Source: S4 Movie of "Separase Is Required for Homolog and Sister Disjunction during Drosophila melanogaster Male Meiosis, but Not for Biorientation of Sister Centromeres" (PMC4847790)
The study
In Drosophila males, homologous chromosomes are held in pairs without recombination, by an alternative conjunction system that includes the protein MNM. The authors deplete subunits of the separase complex (separase is a protease) specifically in spermatocytes and examine the meiotic divisions in fixed and living testis preparations.

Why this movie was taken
It is the THR-depleted counterpart of a control movie (S3 Movie). THR is a separase complex subunit, here depleted by transgenic RNAi (thr-RNAi). Living spermatocytes from dissected, opened testes are filmed in culture medium on a spinning disc confocal microscope during the first meiotic division. Green is MNM-EGFP, known from earlier work to form a prominent spot on the paired X and Y chromosomes early in meiosis I; magenta is the histone His2Av-mRFP, marking chromatin. Single panel; stacks of 30 planes 0.5 µm apart, every 30 s; the printed clock runs from 0 to 43 min. Scale bar 5 µm.

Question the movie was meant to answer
How do the MNM-EGFP signal and the chromosomes behave during the first meiotic division when THR is depleted?

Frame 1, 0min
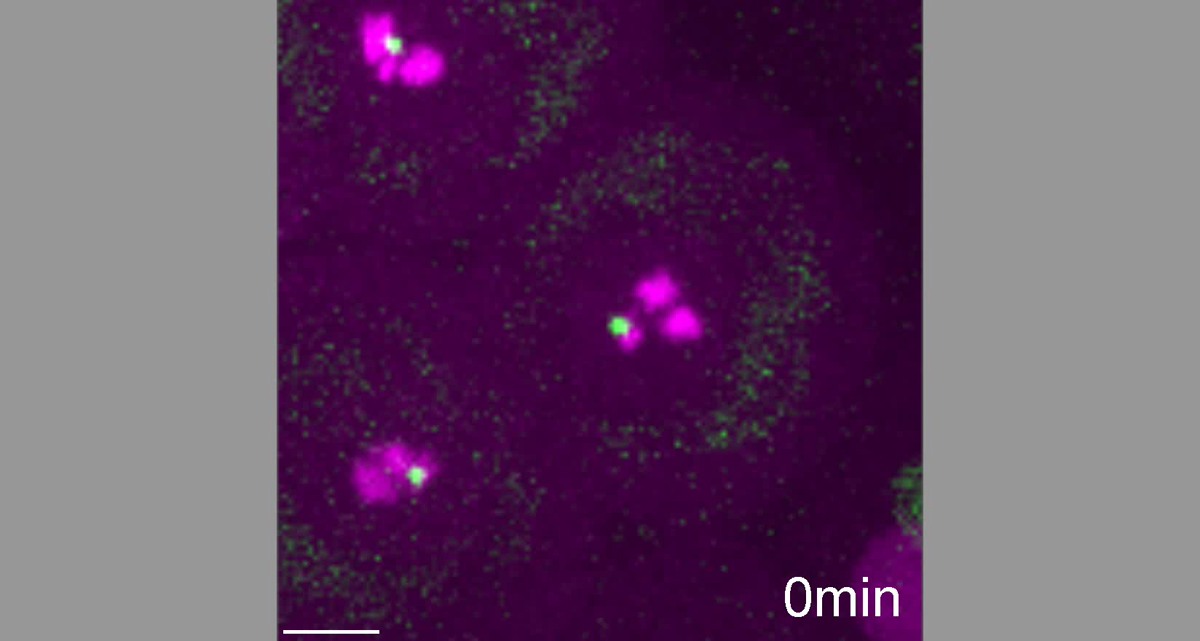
These are Drosophila primary spermatocytes in the first meiotic division, which must separate homologs that never recombined. Each homolog pair, or bivalent, is held by the alternative conjunction system rather than by crossovers, and MNM is one of its proteins. Spindle fibres pull partner homologs toward opposite poles, and this linkage resists until anaphase I, when it must be released. Separase, a protease best known for cutting cohesin, is activated at that transition and needs its THR subunit. Depleting THR therefore tests whether separase activity is also required to remove MNM and let homologs part.

The central cell has entered division and is probably in prometaphase I: His2Av marks condensed chromatin in three separate masses, as expected for the large bivalents, with the tiny fourth chromosomes not resolved. One compact MNM spot sits against the smallest mass, which identifies it as probably the paired X and Y. The faint speckle surrounding a clearer central zone may be cytoplasmic background excluded from the spindle region. Two neighbouring cells also carry one MNM spot each on clustered chromatin. Conjunction thus appears to have been established despite thr-RNAi, so any defect should emerge when the homologs are due to separate.

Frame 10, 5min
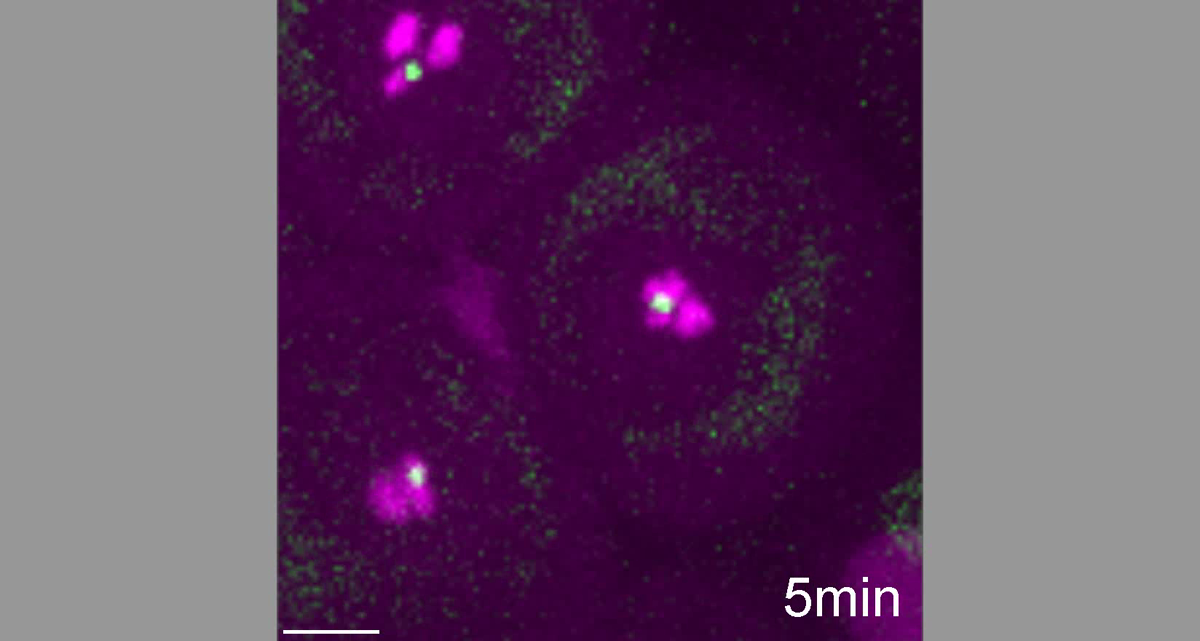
The central spermatocyte is gathering its bivalents, probably congressing them toward a metaphase I plate. The small, MNM-bearing bivalent, probably X–Y, starts apart from the two larger masses, draws in over the first 3 min and lies against or over them by about 4 min, where it stays. The likely driver is kinetochore microtubules pulling partner homologs toward opposite poles: a linked pair can balance those forces and settle mid-spindle. Because stacks are presumably projected, some of the closeness may be overlap in depth.

MNM travels with its bivalent as one compact spot, neither splitting nor clearly fading, so conjunction there persists through these movements. In the upper cell the three masses instead move apart within the first minute, and MNM stays with the smallest, supporting its identification as X–Y. The lower cell's chromatin remains clustered. None of this yet reveals a THR defect, since retained MNM is expected before anaphase.

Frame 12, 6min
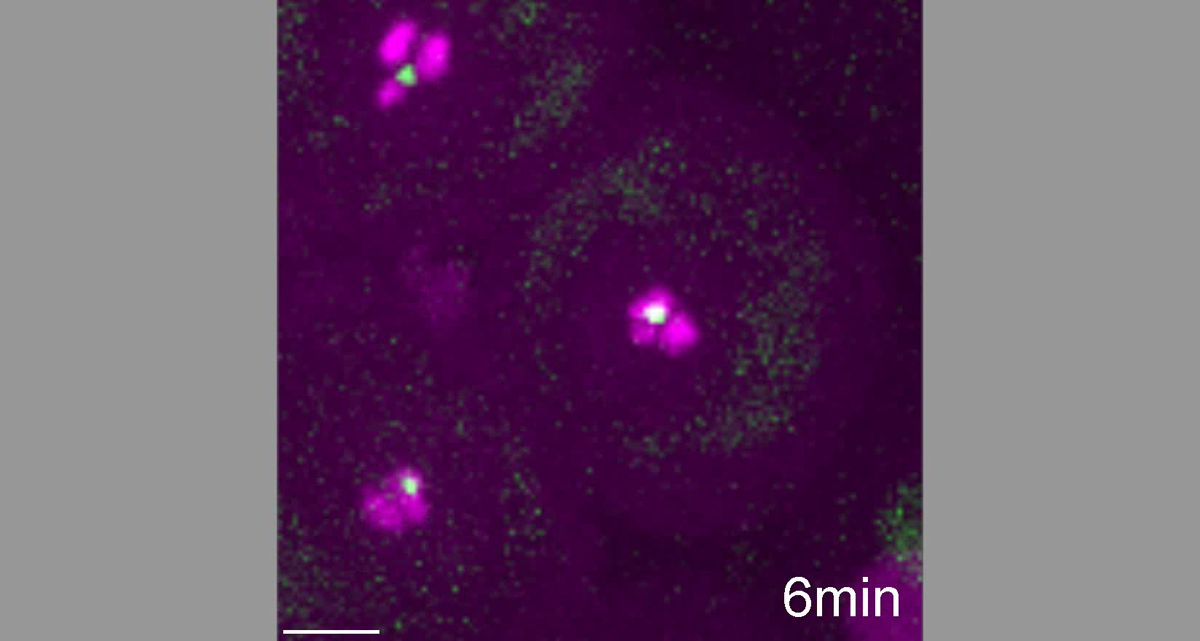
The central spermatocyte holds its bivalents together without starting anaphase. Over this minute the His2Av masses stay in one tight cluster that shifts slightly as a unit, and no chromatin leaves for a pole. This fits bivalents under balanced kinetochore pull in late prometaphase or metaphase I, though without a spindle marker the stage remains a guess. MNM persists as one compact spot over the cluster, so there is still no sign of conjunction being released.

In the upper cell, MNM lies at the inner end of the smallest mass, facing the two larger ones, where there is little histone signal. In other work, MNM concentrates at the X–Y pairing site in the ribosomal DNA, so the spot may mark that local linkage rather than the whole bivalent. The lower cell also keeps a single MNM spot at the edge of its clustered chromatin. Persistence at this stage still cannot be attributed to THR loss.

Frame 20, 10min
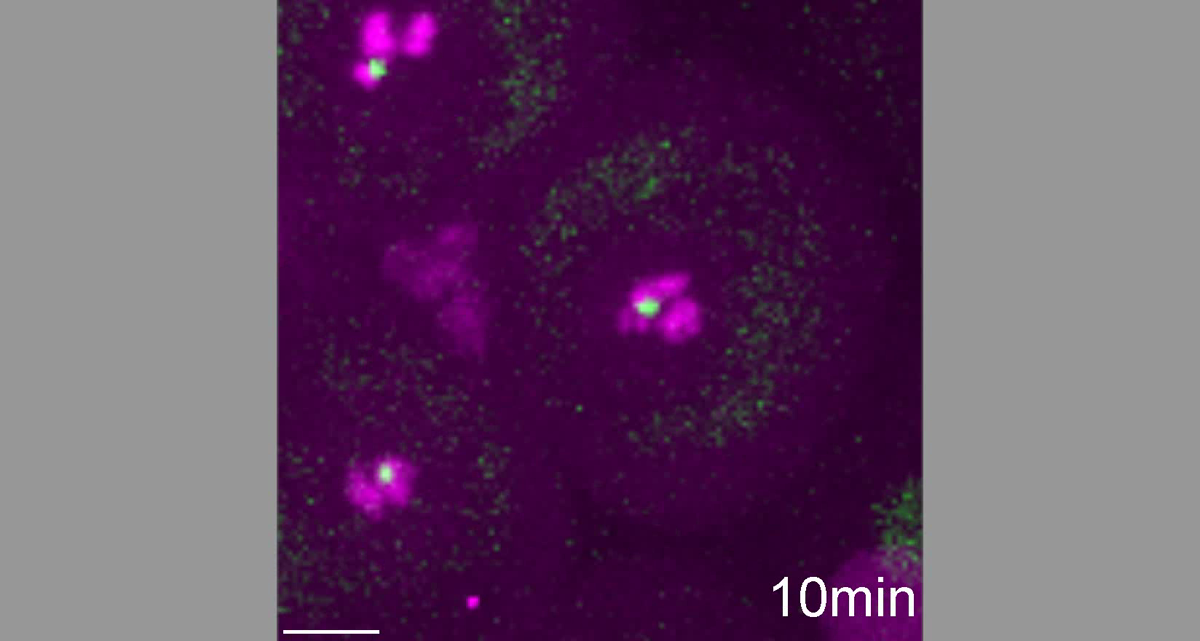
The central spermatocyte still has its bivalents together and has not entered anaphase I, but their arrangement is changing. The compact cluster loosens, mostly after 8 min, and by 10 min its His2Av masses are more elongated with clearer gaps between them. Kinetochore pull is probably stretching or reorienting the linked homologs, although rotation of the group in a projected stack could look similar. No chromatin has set off toward a pole.

MNM remains one compact spot throughout. Less histone signal now coincides with it than at 6 min, so it appears to sit at a junction in the chromatin, consistent with a local pairing site as in the upper cell. There, the smallest bivalent turns or moves closer to a larger one, and MNM goes with it, now lying along its side. The lower cell's chromatin stays clustered around its single spot. Conjunction therefore persists in all three cells, but without visible anaphase this is not yet evidence of failed release.

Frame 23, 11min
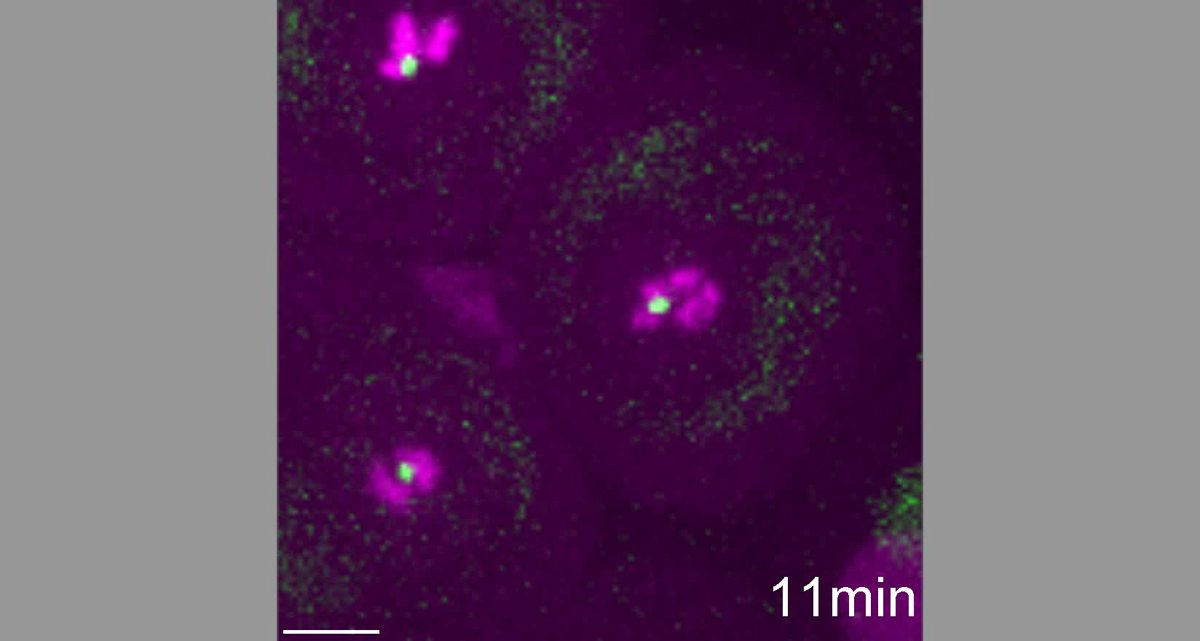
The central spermatocyte is still holding its homologs together under probable spindle tension, with no sign of anaphase I. Its bivalents reorient slightly over this minute: the two larger His2Av masses, on the side away from MNM, now curve around a small gap while staying in contact or overlapping in projection. The MNM-bearing chromatin shows histone signal on both sides of the spot, which would fit X and Y pulled to either side of their pairing site, though the two chromosomes cannot be told apart here. The whole group remains under about 5 µm across, so this is local rearrangement rather than poleward travel.

MNM stays a single compact spot in all three cells, without splitting or clear fading. The upper cell's small bivalent stays against a larger one, and the lower cell's chromatin now curves around its spot. All three cells shift the same way, so that shared displacement is probably sample drift, not chromosome transport. Persistent conjunction remains expected before anaphase and does not yet show a THR effect.

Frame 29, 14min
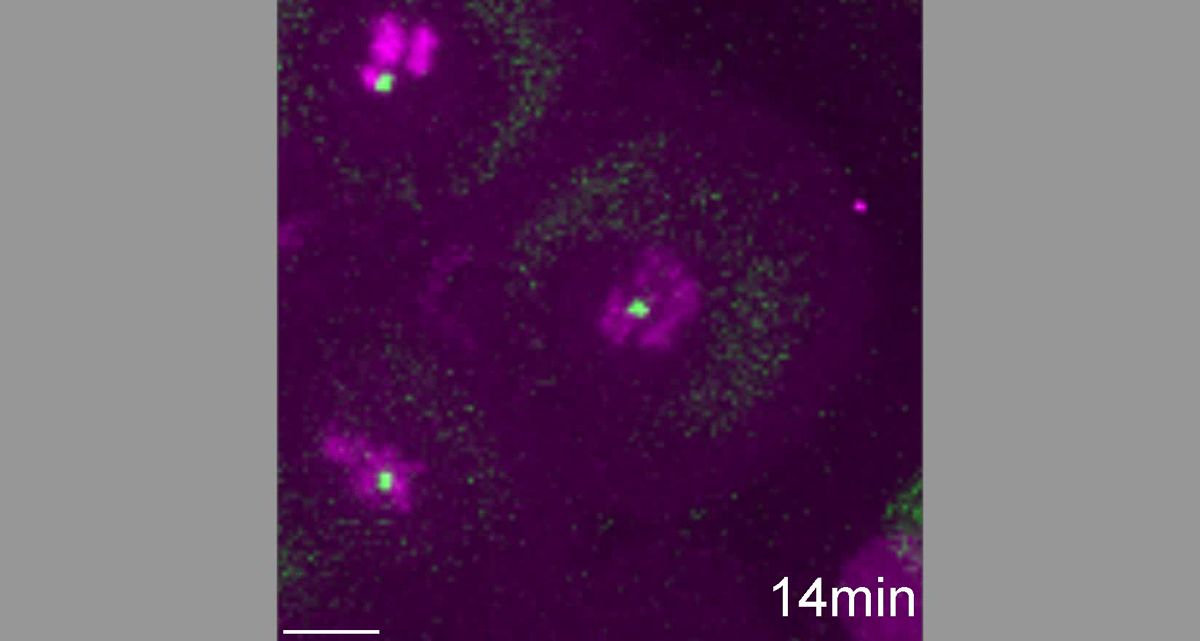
The central and lower spermatocytes are probably attempting anaphase I while at least one bivalent remains conjoined. From about 13 min their His2Av signal weakens and spreads. The central cluster broadens to roughly 5 µm each way, and the lower cell's chromatin draws out to one side. Kinetochore pull on linked homologs could stretch chromatin this way, thinning it over a larger area. Early decondensation is an alternative, and neither cell has yet resolved into two separating chromosome sets. The upper cell's bivalents stay compact and bright, which argues against general bleaching and suggests this cell is at an earlier stage.

MNM remains a single compact spot in all three cells, without clear dispersal. In the central cell it now lies nearer the middle of the spreading chromatin, as a persisting linkage between pulled homologs might. If this is anaphase, such persistence would begin to point to failed MNM removal after THR depletion, but the stage needs confirming from what follows.

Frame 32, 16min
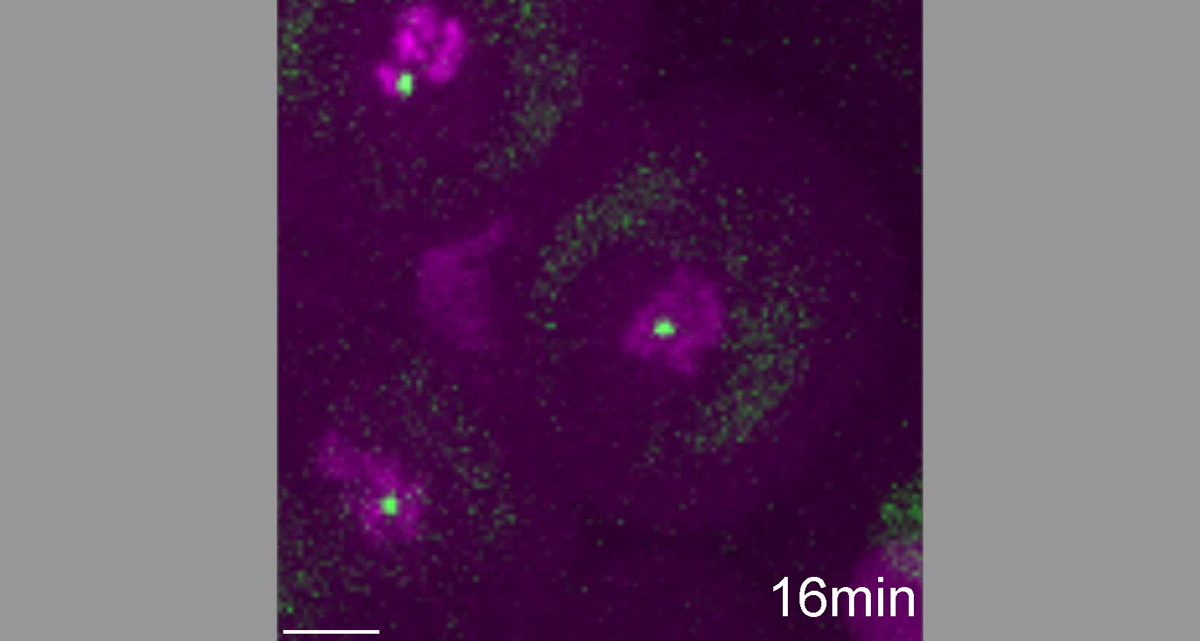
The central and lower spermatocytes are probably leaving metaphase-like condensation without having separated their homologs. In the central cell, the gaps between His2Av masses fill in by 16 min, leaving one dim, more even patch that is scarcely larger than before and sends no chromatin poleward. The lower cell's chromatin also blurs while staying in one group. This favours decondensation over spindle pulling as the cause of the thinning, although overlap in projection could hide a small separation. In other THR-depleted spermatocytes, chromosomes likewise decondense during exit from meiosis I while still joined (PMC7529252).

MNM remains a single compact spot in both cells. If they are indeed exiting division, its persistence on unseparated chromatin would fit failed release of conjunction after THR depletion, with cell-cycle exit proceeding anyway. The upper cell still has fairly bright chromatin and its MNM spot, but its two larger masses now look closer together and more uneven, and they have begun to dim, probably the start of the same change.

The diffuse His2Av patch between the cells, which has come and gone in varying shapes since about 3 min, lacks MNM and is probably a somatic nucleus moving in and out of the imaged volume, not segregated chromatin.

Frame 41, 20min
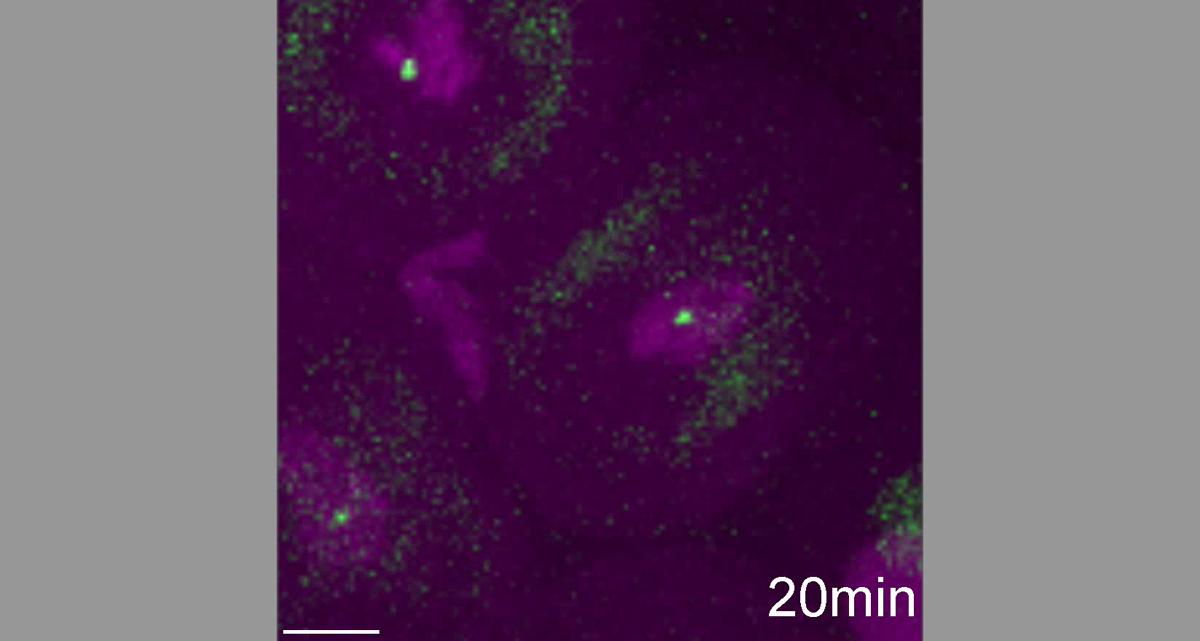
All three spermatocytes continue to lose condensed chromosome structure without separating their homologs. In the lower cell, His2Av spreads steadily into one dim, rounded patch, probably decondensing chromatin in a single nucleus. The upper cell follows a few minutes later, its once bright masses softening and merging through this interval. That delay favours a staged exit from division over general bleaching.

The central cell adds a complication: its chromatin stays one rounded mass of about 6 by 5 µm until 18–19 min, then lengthens to about 7 µm by 20 min, parallel to the flanking bands of cytoplasmic speckle, which have straightened. If those bands border the spindle, the unseparated chromatin may be stretching along its axis, so spindle pulling may now act on top of decondensation.

MNM stays a single spot on each mass, but it weakens in the central cell and especially in the lower one, while the spot in the less advanced upper cell hardly changes. A partial, slow loss that follows each cell's exit is possible; focus could contribute, especially in the lower cell as it drifts. Incomplete MNM removal with unparted homologs increasingly fits a THR-depletion defect. The MNM-free nucleus between the cells bends into a thin V, consistent with a deformable somatic nucleus.

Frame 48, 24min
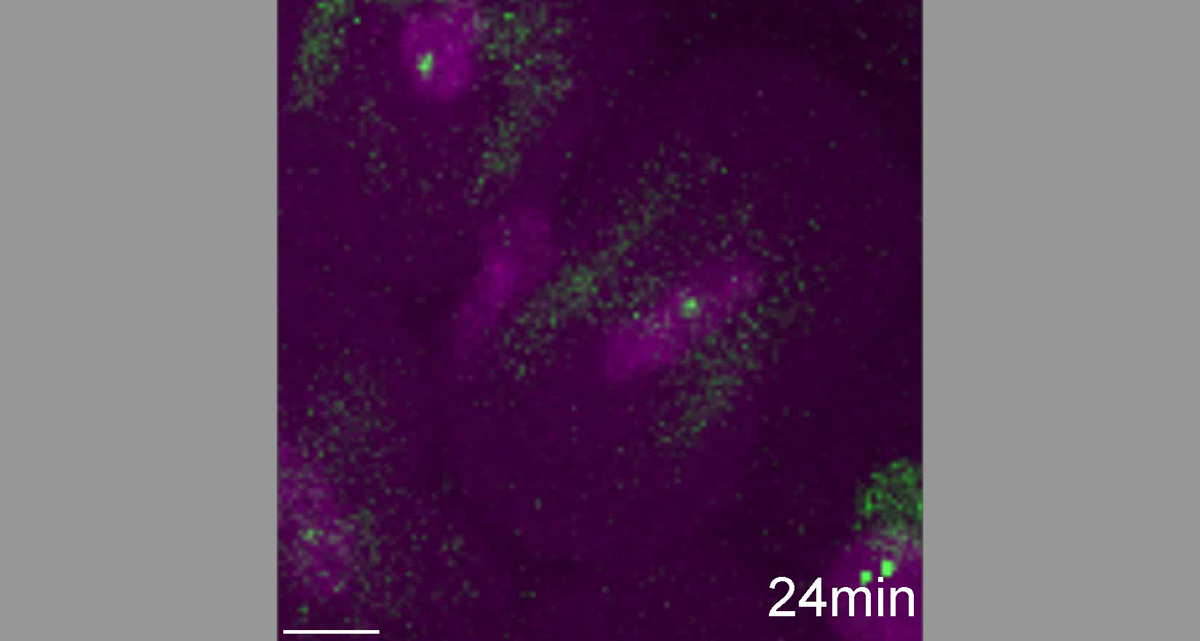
The central spermatocyte is probably in anaphase I, with its spindle pulling on homologs that stay joined. Its His2Av chromatin lengthens gradually, from about 7 to 9.5 µm, and narrows parallel to the flanking speckle bands, but does not resolve into two sets. A persistent MNM spot sits within the stretched mass, between a brighter and a fainter end, as expected if unreleased conjunction resists poleward force. The spot dims by roughly a third over these minutes without splitting, so some MNM may be leaving slowly, although focus could also contribute. Loss of condensation alone would not explain the directed elongation.

In the upper cell, the speckle changes from a ring to straighter bands by 24 min, as in the central cell earlier, probably marking spindle reorganisation. The visible part of its chromatin remains one mass with a clear MNM spot, but it reaches the edge of the field by 24 min, so a separation beyond that edge cannot be excluded. The lower cell keeps a faint MNM spot on its dim chromatin, weaker than at 16 min but not gone.

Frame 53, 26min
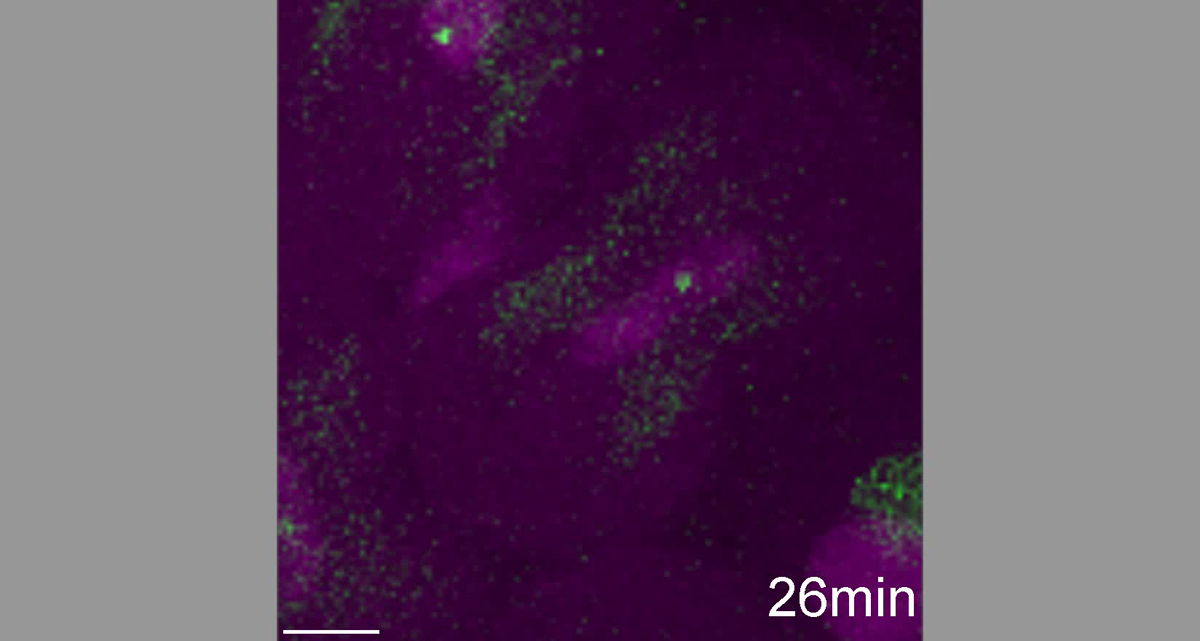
The central spermatocyte is probably continuing anaphase I, and perhaps preparing for cytokinesis, with its homologs still joined. Its chromatin slowly narrows and lengthens, from about 10 to 11 µm, remaining one continuous mass with the MNM spot between its brighter and fainter ends. Gaps open in both flanking speckle bands from about 25 min, within a few micrometres of the level of MNM, as if the cytoplasm around the spindle is sorting into two daughter halves. No furrow is visible, so this remains a guess. If correct, the cell-cycle programme proceeds while unreleased conjunction leaves chromatin spanning the equator, the outcome expected if THR is needed to remove MNM.

The upper cell keeps its MNM spot on the chromatin that is still in view, although the far side of that chromatin is now outside the field. A faint spot flickers in the lower cell, whose chromatin is also passing out of view. Neither neighbour can therefore show whether its homologs have parted.

